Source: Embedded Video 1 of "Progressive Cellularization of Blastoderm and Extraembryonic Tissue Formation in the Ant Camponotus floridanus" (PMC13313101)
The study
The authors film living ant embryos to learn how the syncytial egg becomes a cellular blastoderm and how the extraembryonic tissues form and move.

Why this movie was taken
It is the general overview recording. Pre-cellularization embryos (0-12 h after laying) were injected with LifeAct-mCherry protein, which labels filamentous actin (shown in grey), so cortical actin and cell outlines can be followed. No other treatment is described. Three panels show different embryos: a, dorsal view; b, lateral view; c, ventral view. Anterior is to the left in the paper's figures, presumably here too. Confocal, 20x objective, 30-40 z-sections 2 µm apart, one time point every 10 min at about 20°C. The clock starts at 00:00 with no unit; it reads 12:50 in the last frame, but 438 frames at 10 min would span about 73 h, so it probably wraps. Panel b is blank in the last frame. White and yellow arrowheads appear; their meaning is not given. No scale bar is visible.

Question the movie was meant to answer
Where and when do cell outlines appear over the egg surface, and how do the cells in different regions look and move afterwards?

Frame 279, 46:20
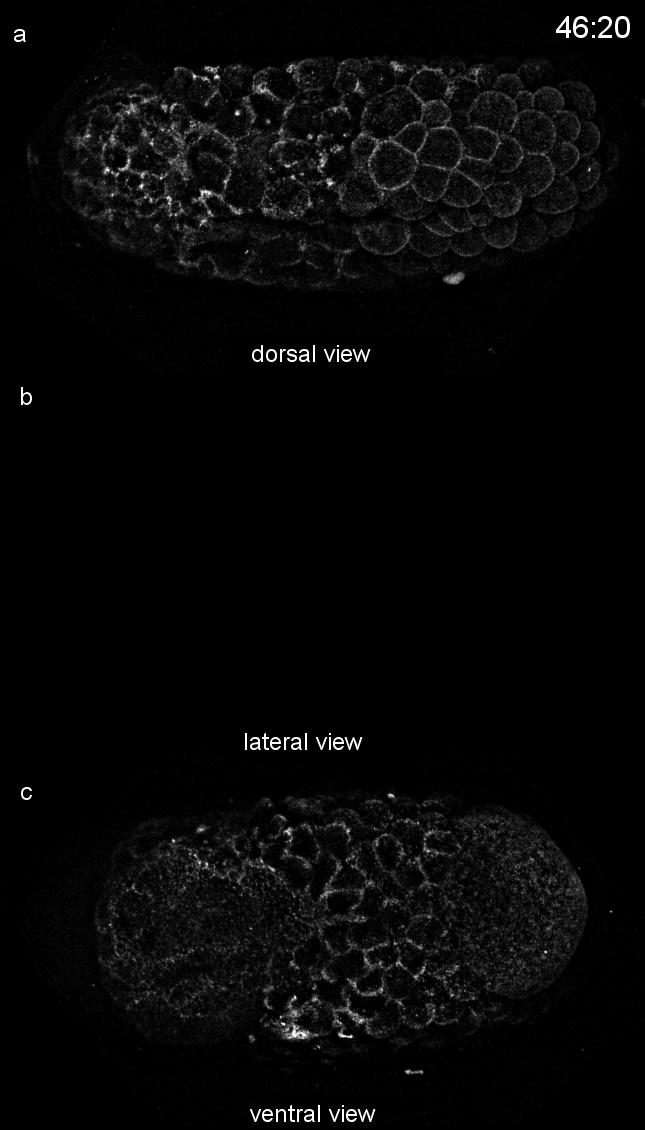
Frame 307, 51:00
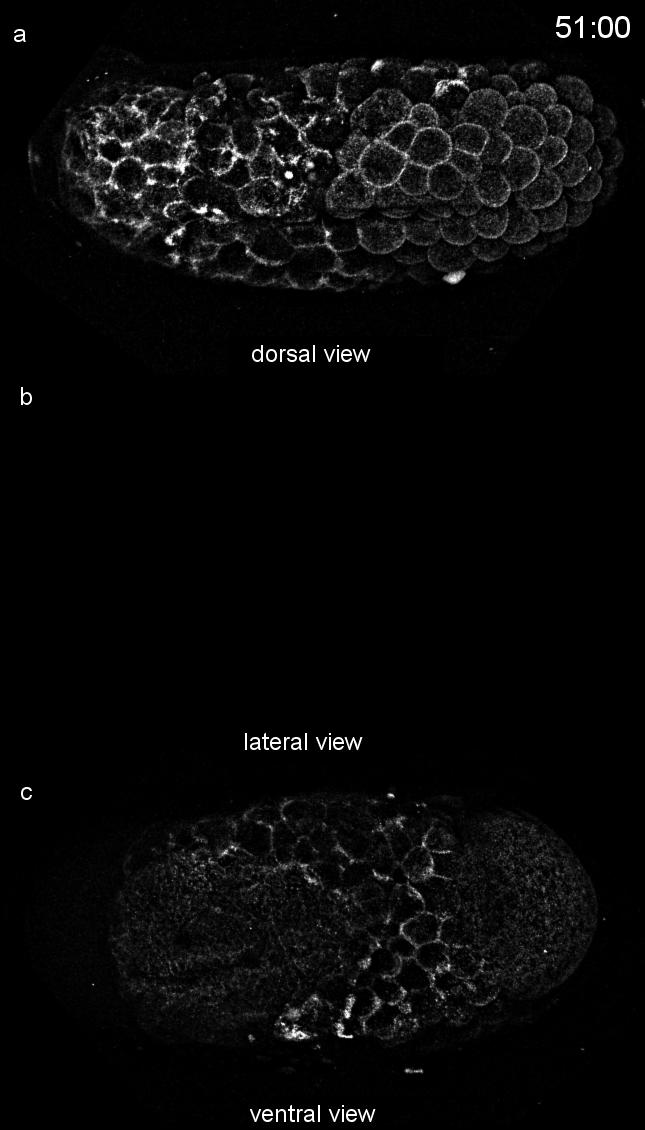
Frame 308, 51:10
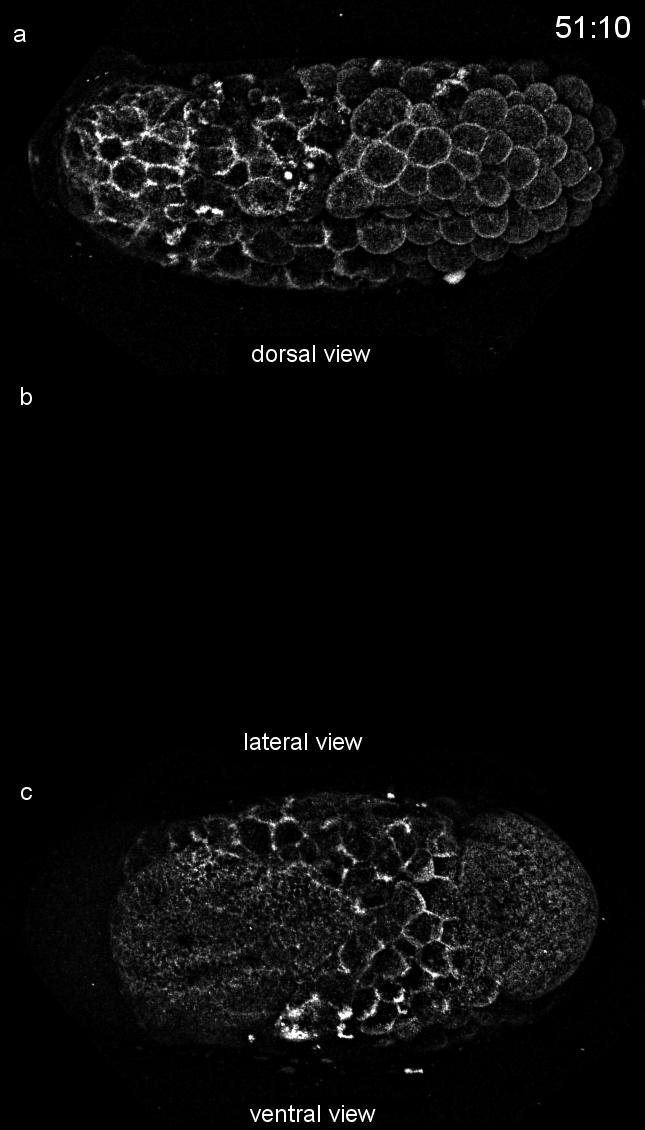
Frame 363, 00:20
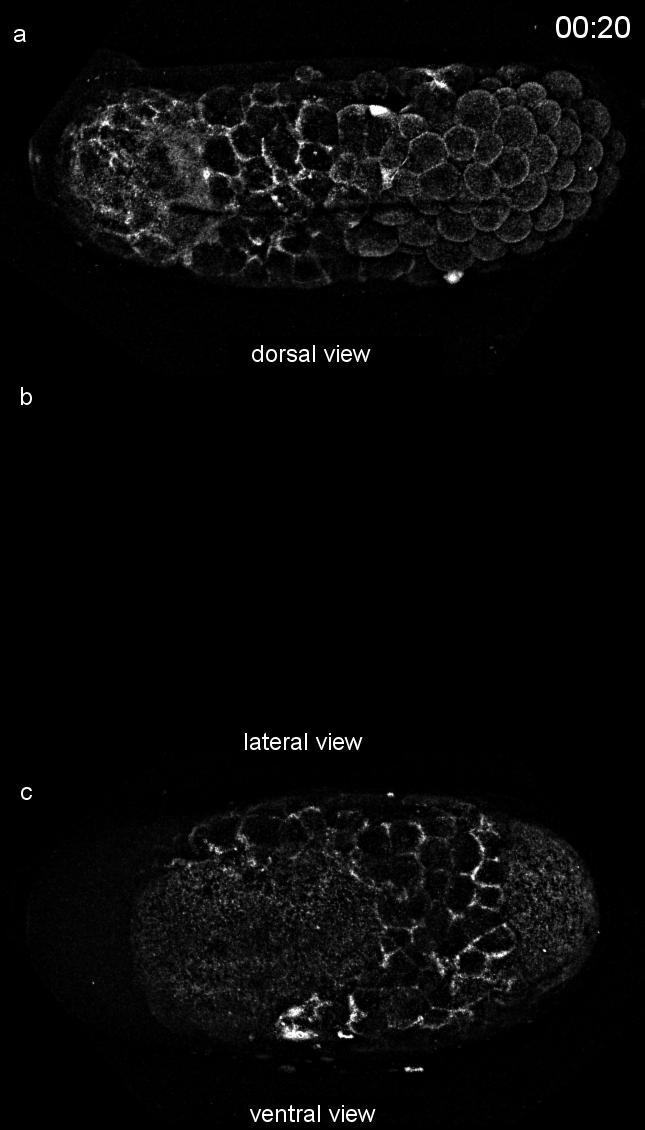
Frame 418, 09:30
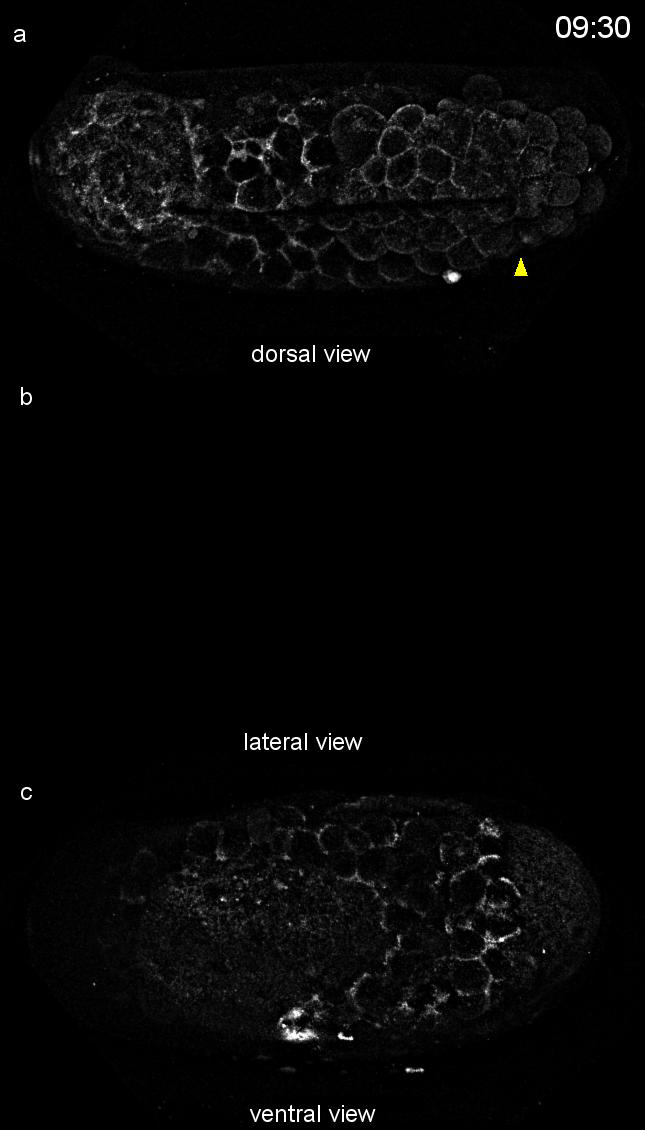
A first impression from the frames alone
Actin gathers in the giant-cell cortex before the sheet's edge arrives, then condenses into a cable. Seen: at 52:00 a faint band lies on the giant-cell side of the border. At 54:00 it is broad and bright with a graded posterior side. By 56:10 it is one thin, bright line that moves to the pole by about 58:10. The early band precedes the sheet's arrival, which the notes place at about 53:30 from the authors' highlighting. Inference: the tissue being covered may prepare the landing site by contracting or by building half of the cable, instead of the cable belonging only to the sheet. In Tribolium a cable lines the closing serosal window.

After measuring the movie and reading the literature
Actin band precedes the enveloping sheet's edge
In one ant embryo, actin gathers along part of the front rim of the germline capsule up to about an hour before the drawn edge of the spreading outer membrane reaches it, and then narrows into a bright line that travels with that edge to the rear of the egg.

The last ventral surface that the ant's serosa must cover is the germline capsule, a smooth body that the authors say forms when large cells fuse. The first reader saw actin gather on it before the serosa arrived. The sight is real, in one embryo; the early start is clear only on part of the rim.

What could not be tested comes first. No membrane or myosin label, z-stack, cut or second embryo is available, so the layer is inferred and contraction or pulling is untested.

The panel brightens 1.65-fold between frames 307 and 308. Ratios that cancel this still show a band rising from about frame 310 on the upper flank and by 317-320 in the middle. In nine strips along the rim, the band comes before the authors' coloured serosa edge in eight. In the top three it leads by 50-60 minutes with the edge 32-38 pixels away. In four others it leads by only 10-20 minutes, one shows no lead, and the lowest, which leads by 60 minutes, has a poor baseline. Control windows deeper in the capsule gave one false onset in eighteen.

Two facts limit the claim. The coloured edge stands still and then jumps a whole cell row at frame 314, so its error is close to the gap measured. A raw moving streak, judged by eye, does reach the rim at about frame 317. Also, the gap at onset shrinks from top to middle, which argues against sensing at a fixed distance and fits spread along the rim, or contact.

The band has a sharp front at the capsule's border, a graded rear, and a sharp upper end near a dark seam in the capsule. A serosal lamella would not be expected to respect that seam, so the capsule cortex is the better home for the early band. Tilting of the rim could still explain its first, faint stage. After contact it halves in width, reaches seven times the interior brightness and crosses to the pole. The serosa edge slows clearly only in the upper strips. The capsule ahead dims late, but flow could not be measured at ten-minute spacing.

The paper describes the serosa's spread; the text read and all five figures show neither band nor cable. Supplement images could not be opened. The nearest known case is fish epiboly, where the yolk layer's actin band pulls the sheet; in Tribolium a cable forms at the serosa's own boundary. What is left as new is the place: an ant's germline capsule. A second embryo is the first need.

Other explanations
1. Faint serosal lamella already on the rim, ahead of the drawn edge: 0.2. For: the drawn edge jumps by a cell row and in 4 of 9 strips the lead is only 1-2 frames. Against: a sharp front limit at the capsule border, graded rear, a sharp upper limit near a capsule seam, and no advance at onset.
2. Contact made first outside the visible field, on the upper flank, with the band then spreading inside the capsule: 0.25 (overlaps with the main reading, since the band would still be in the capsule). For: onset moves from top to middle. Against: the drawn edge at y 815-860 is still at x 441-443 at frame 311-312, as far as the view reaches.
3. Geometry: rim turned edge-on or folded by trophocyte pressure: 0.15 as sole cause. It could explain the early 1.5-2x stage; less easily the later fivefold rise in area (189 to about 1060). Not testable without z-stacks.
4. Display artefact: 0.02. The jump is panel-wide and precedes a local, gradual rise.
5. Snow-plough of capsule actin by the edge, late phase only. For: interior ahead dims 36 to 20.5 while germ disc falls 25.4 to 22.1. Against: normalised band plus interior rises 154 to 179 by frame 324. Patch flow is uninformative: the texture decorrelates in 10 min.

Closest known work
Nearest: PMC12912265 (opened, passages read), zebrafish epiboly. Actin and myosin gather in the yolk syncytial layer beside the advancing margin, form a band and pull the sheet to the pole. Same: a band in the covered, fused territory that travels to the pole. Differs: the fish sheet is already attached to the yolk layer, and flow, myosin and tension were measured.
PMC7645651 (opened, passages read), Tribolium: an actomyosin cable forms at the serosa-embryonic (prospective amnion) boundary and lines the serosal window. Differs: no band described, in the passages read, in a separate tissue ahead of a free edge.
PMC6231767 (opened, passages read), Megaselia: F-actin at the serosa's leading edge, and a pause linked to yolk-sac coupling. Differs: yolk sac, no early band in the passages read.
Left as new: in an ant, a rim band on the germline capsule that starts before the drawn serosa edge reaches it. Chen et al. 2025 (Qeios) and the primary fish flow paper (Behrndt 2012) were not opened.

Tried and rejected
Gain jump as cause: rejected. Fixed-distance response of about one cell row: not supported, the gap at onset ranges from 38 to 7 px. General slowing of the serosa at the rim: narrowed to the upper four of nine strips. Repetition in the dorsal embryo: no comparable band, but different cells. Actin flow in the capsule: uninformative; the same method does track the moving band (NCC 0.8-0.9). Conservation of capsule actin: later values confounded by the shrinking window. One bright trophocyte cap beside the edge at 317-320 was seen, not counted. In a check the rows 965-1005 gave no clear early onset because trophocytes contaminate the baseline.

